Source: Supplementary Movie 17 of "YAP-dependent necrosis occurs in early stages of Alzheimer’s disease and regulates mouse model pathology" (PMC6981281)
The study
The authors examine neuronal death in Alzheimer's disease using mouse models, patient tissue and neurons derived from human iPS cells. Some iPS lines were genome-edited to carry the APP KM670/671NL mutation on one or both copies; all lines share the same background.

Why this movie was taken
It belongs to a set (Movies 13-18) comparing normal, heterozygous and homozygous APP-mutant neurons given AAV-YAPdeltaC (YAPdeltaC is a neuronal isoform of the co-transcriptional factor YAP) or an empty control virus (AAV-NINS). From the order of the set, this is probably a heterozygous mutant neuron given AAV-YAPdeltaC, but the available legend does not confirm genotype or virus. Red: ER-Tracker (endoplasmic reticulum); green: BTA1 (intracellular amyloid beta); overlap looks yellow. The grey image is probably transmitted light. Single panel, x60 objective, 30 min between images according to the methods, 33 frames; imaging began six days after virus was added. No clock or scale bar is visible in the frames supplied.

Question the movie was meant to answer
How do the endoplasmic reticulum, the amyloid beta signal and the shape of the neuron behave over time under this condition?

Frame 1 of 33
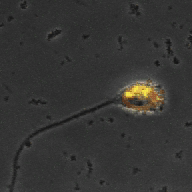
This is a single human iPS-derived neuron: a compact cell body that sends out one long, smooth neurite. ER-Tracker fills the cytoplasm around a dark oval that is probably the nucleus, as expected for ER continuous with the nuclear envelope. The ER folds new membrane proteins, including APP, and stores calcium. APP is then cut by β- and γ-secretase, mostly in later secretory and endosomal compartments, and the KM670/671NL mutation is known to favour the β cut and so raise amyloid beta output.

BTA1 already overlaps ER-Tracker strongly in a thick cap on one side of the presumed nucleus, and more weakly around the rest of it. Amyloid is therefore probably loaded in or near the perinuclear ER, although in a rounded soma this overlap cannot exclude Golgi, endosomes or lysosomes lying above or below it.

The experiment asks whether this load goes on to destabilise the cell. In related work, loss of YAP-TEAD transcription leads to a slow necrosis in which the ER balloons, and YAPdeltaC is meant to restore that transcription. For now the neuron looks structurally intact: the soma is tapered into an unbeaded neurite, and no ER-filled balloon bulges from it. The small irregularities along the far edge of the soma are a baseline to watch.

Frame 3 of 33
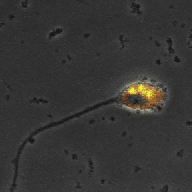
The neuron is rearranging the contents of its soma over about an hour without losing its structure. The broad cap where BTA1 overlaps ER-Tracker first becomes mottled, then resolves into about three strong patches in an arc over the presumed nucleus and down its side away from the neurite. The nuclear gap becomes rounder and sits slightly closer to the neurite base.

Membrane compartments carried along microtubules by dynein and kinesin could regroup this way within an hour, so the amyloid-rich membranes are probably being repositioned. A slight roll of the soma or a change of focus could give the same pattern, and the narrower cap does not by itself show that amyloid was cleared.

ER-Tracker still surrounds the nucleus and stays within the soma. The irregularities at the far edge remain small and have not become an ER-filled balloon. The neurite remains continuous and unbeaded, so there is no sign yet of the ballooning necrosis.

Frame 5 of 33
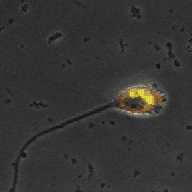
The neuron draws its amyloid-loaded membranes into a more continuous crescent against the nucleus: the separate BTA1 patches broaden and join over the top of the nuclear gap and down its side away from the neurite. Perinuclear compartments crowding together would produce this, probably by microtubule-based transport, and blocky image compression may exaggerate the merging. The larger bright area does not by itself show new amyloid production.

The soma lengthens slightly toward the neurite, its far end narrows, and the nuclear gap becomes a longer oval again. The earlier rounding was therefore reversible, which fits a change in cell shape or a slight roll better than lasting nuclear damage. ER-Tracker still rings the nucleus without forming a balloon.

A small dark body, wider than the neurite itself, moves away from the soma over the hour. It starts beside the shaft, swings onto it, then ends slightly off its axis farther along. A particle stuck to the neurite surface, or a small side bulge, would behave this way more readily than a varicosity carried inside the shaft, and the motion is far slower than typical fast axonal transport.

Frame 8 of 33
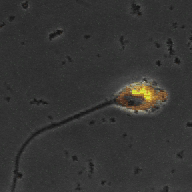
The neuron is extending ER-rich cytoplasm into the end of its soma opposite the neurite. ER-Tracker fills that tip progressively over about 90 minutes, and it now ends in a small blunt lobe. ER sliding along microtubules into a moving cell edge could do this, as could local swelling of the ER. The lobe is still small, broadly continuous with the soma and low in BTA1, so it is not yet a ballooning event, but it is the place to watch.

The BTA1-rich membranes break into patches, partly rejoin, then form a thinner band hugging the nucleus. The broad crescent noted earlier was therefore transient and should not be read as lasting compaction; reshuffling or focus explains it better than amyloid loss. The nuclear gap keeps its oval form.

The neurite stays unbeaded. The dark body barely moves at first, then travels faster away from the soma, staying on one side of the shaft throughout. Such stop-and-go motion fits material attached to the surface and pulled along by the cytoskeleton beneath, although a side bulge of the neurite remains possible.

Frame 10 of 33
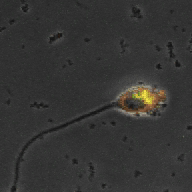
The neuron keeps reshaping the end of its soma opposite the neurite, but the ER-filled lobe there does not grow into a balloon over this hour. The lobe becomes more distinct, with a narrower base, and tilts to one side. Dark, irregular cytoplasm or membrane next to it carries little ER-Tracker. This fits a mobile protrusion with ER drawn into it better than progressive ER swelling, although an early bleb is not excluded.

BTA1-rich membranes gather into a compact mass on the nuclear side facing the lobe, yet the lobe itself stays low in BTA1. Where the band thins over the nucleus, a few spots now show BTA1 with little ER-Tracker. Some amyloid may therefore sit in non-ER compartments such as endosomes or lysosomes, but frame-to-frame color shifts and compression make this tentative.

The neurite remains continuous. Its dark swelling pauses, then moves farther from the soma, repeating the earlier stop-and-go pattern.

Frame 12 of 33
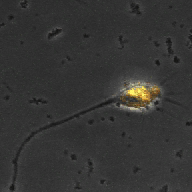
The neuron pulls its soma into a shorter, more compact shape, and most of the change comes in the last half hour. The ER-filled lobe first rounds up on a narrow base, then sits back against the soma. This reversal supports a mobile protrusion over progressive ER ballooning, although a transient bleb remains possible.

As the far end draws in, several thin, straight processes become visible fanning out from it. They are probably retraction fibres still attached to the substrate, or actin-rich filopodia probing it.

The neurite changes in the same half hour: along its whole length it thins and loses about a third of its contrast, while specks on the dish stay equally sharp. A loss of focus is therefore unlikely. A shared cause, such as weakening adhesion or cytoskeletal support, could make soma and neurite withdraw together. The process is still continuous and not yet clearly beaded.

BTA1-rich membranes spread into a broader mass overlapping ER-Tracker, and the nuclear gap narrows to a slit. A rounding or rolling soma would stack membranes over the nucleus this way, so neither new amyloid nor nuclear shrinkage is required. The BTA1 spots with little ER-Tracker disappear, weakening my earlier suggestion of a separate endosomal or lysosomal pool.

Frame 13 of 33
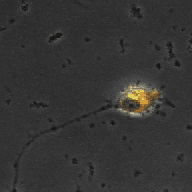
The neuron's neurite deteriorates further: within half an hour its contrast falls to about half of what it was an hour ago, and it becomes thin, with small dark swellings along it and a lumpy base where it meets the soma. A short, faint spur now stands out at its bend. Local cytoskeletal disruption or osmotic stress can bead a neurite this way, and so can clustering of cargo in a process that has thinned; the spur may be membrane left behind as it thins. Specks on the dish keep their sharpness, so a focal shift cannot easily explain the fading. The neurite can still be traced along its length, so this looks like stress or early degeneration rather than breakage.

The soma becomes taller and rounder. The nuclear gap reopens from a slit into a broad oval with a dark spot inside, perhaps a nucleolus, which supports overlying membranes rather than nuclear shrinkage in the last note. Strong BTA1 overlap shrinks to patches above the nucleus, while ER-Tracker dominates the side away from the neurite; reshuffling or focus could do this without amyloid clearance.

At that end the ER-filled lobe becomes a pointed extension, and a short, thick process appears beside it, so the edge is still remodelling without an ER balloon.

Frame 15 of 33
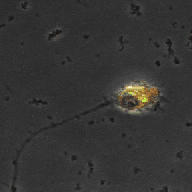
The neuron withdraws its protrusions and rounds up over this hour. The short, thick process at the end opposite the neurite shrinks first and is almost gone by the end, while the pointed ER-rich extension draws back into a blunt lobe. Actomyosin contraction and loss of adhesion probably drive this. The lobe does not enlarge as the soma rounds, which again argues against ER ballooning.

BTA1 overlap with ER-Tracker spreads from patches into a broad region above and beside the nucleus, and two small spots beside the nuclear gap now show BTA1 with little ER-Tracker. Their return revives the possibility of an endosomal or lysosomal amyloid pool that I had played down. The one above the nucleus is already hinted at half an hour earlier, but the other appears only in the last image, and a channel shift or compression could produce both.

The nuclear gap becomes rounder without collapsing. The neurite remains continuous and its swellings do not multiply, so beading has not progressed; its contact with the soma looks fainter, possibly hidden by the halo of the rounder cell.

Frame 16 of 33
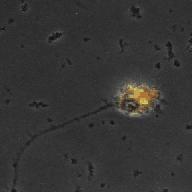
The neuron holds its rounded shape over this half hour, while its amyloid-loaded membranes separate again. The broad BTA1 region divides into a patch above the nucleus and a smaller one on the side away from the neurite, with ER-Tracker dominating the cytoplasm between them. Such splitting and rejoining has recurred since the start, so it probably reflects reshuffling of perinuclear compartments or a change in the focal slice rather than amyloid loss.

The smaller patch lies where the larger BTA1-only spot was, but now overlaps ER-Tracker, and the other spot is no longer distinct. A compartment could stay put while ER moves over or under it, but a channel shift is as likely, so the case for a separate endosomal or lysosomal pool is weak again.

ER-Tracker traces the neurite-facing side of the nuclear gap more clearly, and the blunt lobe does not enlarge. The neurite remains continuous without further beading, so the rounding has not led to ER ballooning or collapse.

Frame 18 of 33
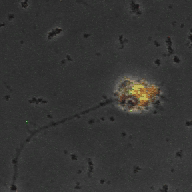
The neuron bulges slightly from the upper shoulder of its soma, on the neurite side, as ER-poor cytoplasm comes to occupy that region. The change begins in the first half hour and is clearer by the end, when one or two rounded, dark profiles appear there. They could be vacuoles or swollen endosomes, or folds in the rounded cell's surface; a focal shift could also reveal them. Only faint ER-Tracker is scattered over this shoulder, but that does not exclude an early ER balloon: in companion movies of homozygous mutant neurons, described as showing ER ballooning, the balloons are also pale-rimmed and poor in ER-Tracker. It is a new place to watch. The older ER-rich lobe at the opposite end does not enlarge.

The two BTA1-rich patches join, then partly separate, repeating the earlier reshuffling. A BTA1-only spot appears within the lower patch and is gone half an hour later, so it gives little support for a stable non-ER pool. ER-Tracker dims around the nuclear gap, so the clear rim noted last time was not lasting.

The neurite stays continuous, with no further beading. The short side spur at its bend has been there since the neurite thinned, so it is probably residual membrane or a retraction fibre rather than new growth.

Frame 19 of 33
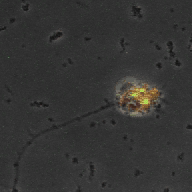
The neuron's shoulder on the neurite side swells into a smooth, rounded dome within half an hour, with only faint, patchy ER-Tracker over it. The one or two dark profiles seen there before give way to a dim crescent beneath a pale, even rim. A membrane bleb filled with ER-poor cytosol, formed where the cortex loosens or water enters, would look like this, as would a large vacuole. A ballooned ER cisterna would too: swelling dilutes any label in its lumen and leaves only a thin labelled membrane. The pale-rimmed, ER-Tracker-poor balloons of homozygous mutant neurons in companion movies look much the same, so this may be the first sign of the ballooning that the experiment was looking for.

Stronger ER-Tracker forms an arc over the nuclear gap, reaching back toward the neurite, as though the bulk ER borders the dome without filling it. Three small areas within the BTA1 patches now favour BTA1 over ER-Tracker. Since such spots have come and gone, and these are blocky, they do not establish a separate amyloid pool.

The opposite lobe does not enlarge, and the neurite remains continuous without further beading.

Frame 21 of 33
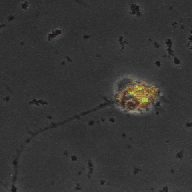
The neuron keeps the bulge on the neurite side of its soma for this hour, and ER-Tracker remains weak within it. The dim interior widens and becomes more even, first in patches and then as a smooth pocket beneath the pale rim, which is probably partly optical halo. A pocket of organelle-poor cytosol would look like this, as would a large vacuole or a swollen ER cisterna. Blebs pushed out by cell pressure normally regrow an actin cortex that can pull them back (PMC3989058), usually within minutes. Persistence therefore suggests water entry, a failed cortex or an internal swollen compartment, although half-hour sampling could miss cycles.

The nuclear gap becomes less clear: after briefly reopening, it fills with dim ER-Tracker signal and its label-free area shrinks by about a third compared with just before the dome formed. ER crowded over the nucleus by the swelling, or an altered nuclear envelope, could do this. In a companion homozygous neuron, ER-Tracker also spreads over the nucleus as a balloon grows.

The three BTA1-dominated areas stay in nearly the same places relative to the nucleus. That modestly strengthens the case for amyloid-rich compartments distinct from the bulk ER, perhaps endosomes or lysosomes, though their blocky edges urge caution. The overall extent of BTA1 overlap does not clearly change.

The opposite ER-rich lobe merges more smoothly with the soma, and the neurite remains continuous.

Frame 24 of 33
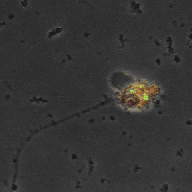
The neuron's bulge on the neurite side is now growing: its dim pocket widens modestly in the first half hour, then more than doubles in the next into a nearly spherical, pale-rimmed bleb, larger again by the end. In that jump the interior becomes about as clear as the surrounding medium, so it probably holds watery fluid with few organelles. Water entering a swollen ER cisterna or vacuole, or cytosol pressed through a weakened cortex, would inflate it this way, with the cell's ion balance or membrane anchoring probably failing locally.

ER-Tracker is absent from the interior, but a faint streak and specks lie along the upper rim next to the soma. A hugely dilated ER cisterna could look like this, with dye left only in its thin membrane, and so could ER squeezed to the edge of a cytosolic bleb. The companion homozygous balloons have the same pale rim and label-poor interior.

The three BTA1-dominated areas persist beside the nuclear gap, briefly blending with ER-Tracker midway, which keeps a distinct amyloid compartment plausible. BTA1 stays out of the bleb. ER-Tracker increasingly dominates the opposite lobe, which narrows at its base again without ballooning, and dim signal still covers much of the nucleus. The neurite remains continuous.

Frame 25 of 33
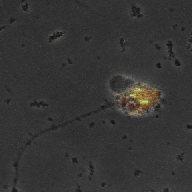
The neuron's bleb swells more slowly over this half hour after its sudden inflation: its outer margin still advances slightly toward the neurite side, while its height stays about the same. It remains broadly joined to the soma's shoulder, and its outline is crisp. Inflation has slowed rather than stopped, as if water entry or internal pressure is now partly balanced by membrane tension or a partly rebuilt actin cortex. Only faint ER-Tracker specks lie along the upper rim, which does not settle whether the interior is cytosol or a dilated ER space.

The opposite ER-rich lobe loses its narrow base and merges into a shorter, blunter soma, another reversal that argues against ballooning there. ER-Tracker becomes patchier toward the neurite, where a small, pale-rimmed rounded profile appears between the bleb and the neurite base. It may be a vacuole or second small bleb, but a surface fold or focal change could also reveal it.

The three BTA1-dominated areas persist with altered, blocky shapes, and BTA1 remains outside the bleb. The neurite is still continuous, with no clear spread of damage.

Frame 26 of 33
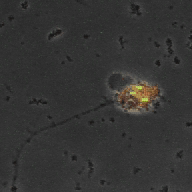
The neuron's bleb keeps lengthening slowly toward the neurite side for a second half hour, far more gently than during its sudden inflation. The pocket now looks partly divided, with a rounded outer part and a smaller dim part nearer the soma, separated by a shallow notch in the rim. Uneven cortex-to-membrane anchoring could constrict a bleb this way, as could two adjoining vacuoles or swollen ER compartments. One small ER-Tracker speck lies near the notch, where faint signal has lined the upper rim since the bleb inflated. It may be a thin remnant of ER caught at the boundary, but a blocky speck cannot settle what fills the bleb.

The small rounded profile near the neurite base is no longer distinct, which favours a transient fold or focal effect over a growing second bleb. ER-Tracker spreads more evenly through the neurite-side cytoplasm, reversing its earlier patchiness.

The three BTA1-dominated areas keep their relative positions, and BTA1 stays out of the bleb. The neurite remains continuous; apart from its earlier thinning, the swelling appears confined to the shoulder.

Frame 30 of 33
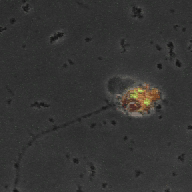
The neuron's bleb goes on lengthening slowly for two more hours: its outer margin creeps farther toward the neurite side while its height stays nearly constant. The swelling is therefore slow and directional rather than balanced, as if fluid still enters but membrane tension or attachment to the soma resists growth in other directions. The notch persists for about 90 minutes, then softens in the last half hour as the two parts form a smoother, longer pocket along the shoulder. Two connected compartments relaxing together would do this, though a slight roll or focal change could hide the notch.

The distinct ER-Tracker speck is gone within half an hour, but very faint signal remains scattered along the upper rim and weakens with time. Thinly stretched ER membrane would fade this way, although it is too weak to identify what fills the bleb. Dim ER-Tracker also still covers much of the nuclear gap.

The three BTA1-dominated areas blend partly with ER-Tracker midway, then re-emerge in the same relative places, again favouring anchored amyloid-rich compartments. Their changes in size are within the usual fluctuation, and BTA1 stays out of the bleb. The neurite stays continuous: the neuron has neither ruptured nor recovered its shape.

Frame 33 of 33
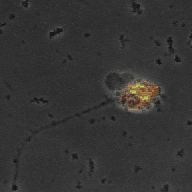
The neuron ends the movie with its bleb intact, still slowly lengthening and visibly divided. Within half an hour a rounded outer compartment stands apart from a smaller one nearer the soma, and after 90 minutes the boundary between them is clearest. My earlier suggestion that the two parts were relaxing together therefore looks wrong: they are more likely adjoining vacuoles, swollen ER compartments or blebs, or one bleb pinched by uneven cortical anchoring, with focus affecting how well the boundary shows. The outer margin creeps a little farther from the soma, so no stable size has been reached.

A small ringed profile is again distinct near the neurite base, so the one I dismissed may be a persistent vacuole, though a surface fold remains possible.

The BTA1-dominated areas keep their places until shortly before the end and are less distinct in the last image, with no net change in the extent of BTA1 overlap. Neither marker fills the bleb, dim ER-Tracker covers most of the nuclear gap, and the thinned neurite stays continuous. Over about 16 hours, this neuron develops lasting swelling that resembles the balloons of companion homozygous mutant neurons, without visible rupture; neither its ER origin nor any effect of YAPdeltaC can be confirmed from this cell.

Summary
This neuron makes membrane proteins, including APP, in its ER; secretases cut APP mainly in later compartments, and the Swedish mutation is known to favour amyloid beta production. BTA1 overlaps perinuclear ER-Tracker from the start. For about 5 h the neuron reshuffles these membranes and remodels an ER-rich lobe opposite its smooth neurite, without ballooning there. At 5.5–6 h the soma rounds and the neurite loses about half its contrast, becoming thin and lumpy; dish specks stay sharp, so this is probably weakened adhesion and cytoskeletal change rather than focus. The neurite never recovers. From about 8.5–9 h a bulge poor in ER-Tracker rises on the neurite-side shoulder, and by about 10 h dim ER-Tracker covers much of the nuclear gap. The bulge inflates suddenly between 10.5 and 11 h, then keeps lengthening slowly until 16 h, when it is clearly divided. Water entry into swollen ER, a vacuole or a weakly anchored bleb could drive this. The neuron ends damaged but without visible rupture or neurite breakage.

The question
The movie answers partly. Strong ER-Tracker stays perinuclear and in the opposite lobe, which never balloons (frames 1, 10, 16, 24, 33). BTA1 stays perinuclear. Both signals fall by about half over the movie, mostly early, and BTA1 falls slightly more; bleaching or soma rounding could cause this, so it shows neither new amyloid nor clearance. Three BTA1-dominated areas keep their places for about 7 h (frames 19–32). The neuron rounds, its neurite thins (frames 12–13), and a bleb grows, fast then slowly, and divides (frames 19–33). Neither marker fills the bleb, but that does not exclude ER ballooning: in companion Movies 3 and 9, homozygous neurons in the set described as ER ballooning form similar pale-rimmed, ER-Tracker-poor balloons. Extremely enlarged ER is known from transcription-repression necrosis in other neurons (PMC5341362). Neurons in Movies 14 and 16 show no such balloon. One cell of unconfirmed genotype and virus cannot show whether YAPdeltaC protects; that needs many cells and matched controls.

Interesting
First, the neurite thins and the soma rounds about 3 h before the bleb appears. Loss of process and soma support also comes shortly before ballooning in the neurons of Movies 3 and 9. I am fairly sure of the order, not of cause. Imaging actin, tubulin and calcium in focal stacks, with and without myosin inhibition, would test it.

Second, the bleb inflates in one burst, then creeps outward for about 5 h and divides instead of bursting. It could be dilated ER, vacuoles or a cytosolic bleb. I am confident it keeps lengthening and resembles the companion balloons, unsure what it is. A plasma-membrane marker, a luminal ER protein, a cytosolic protein and electron microscopy would separate these; changing osmolarity would test water entry.

Third, dim ER-Tracker spreads over the once-clear nuclear gap as the bleb forms (frames 19–21) and stays to the end; the homozygous neuron of Movie 3 does the same. ER probably comes to lie over the nucleus in the rounded soma, though envelope damage is possible. I am fairly confident of the change, not of its cause. Confocal imaging with a DNA dye, lamin and a nuclear-import reporter would decide.

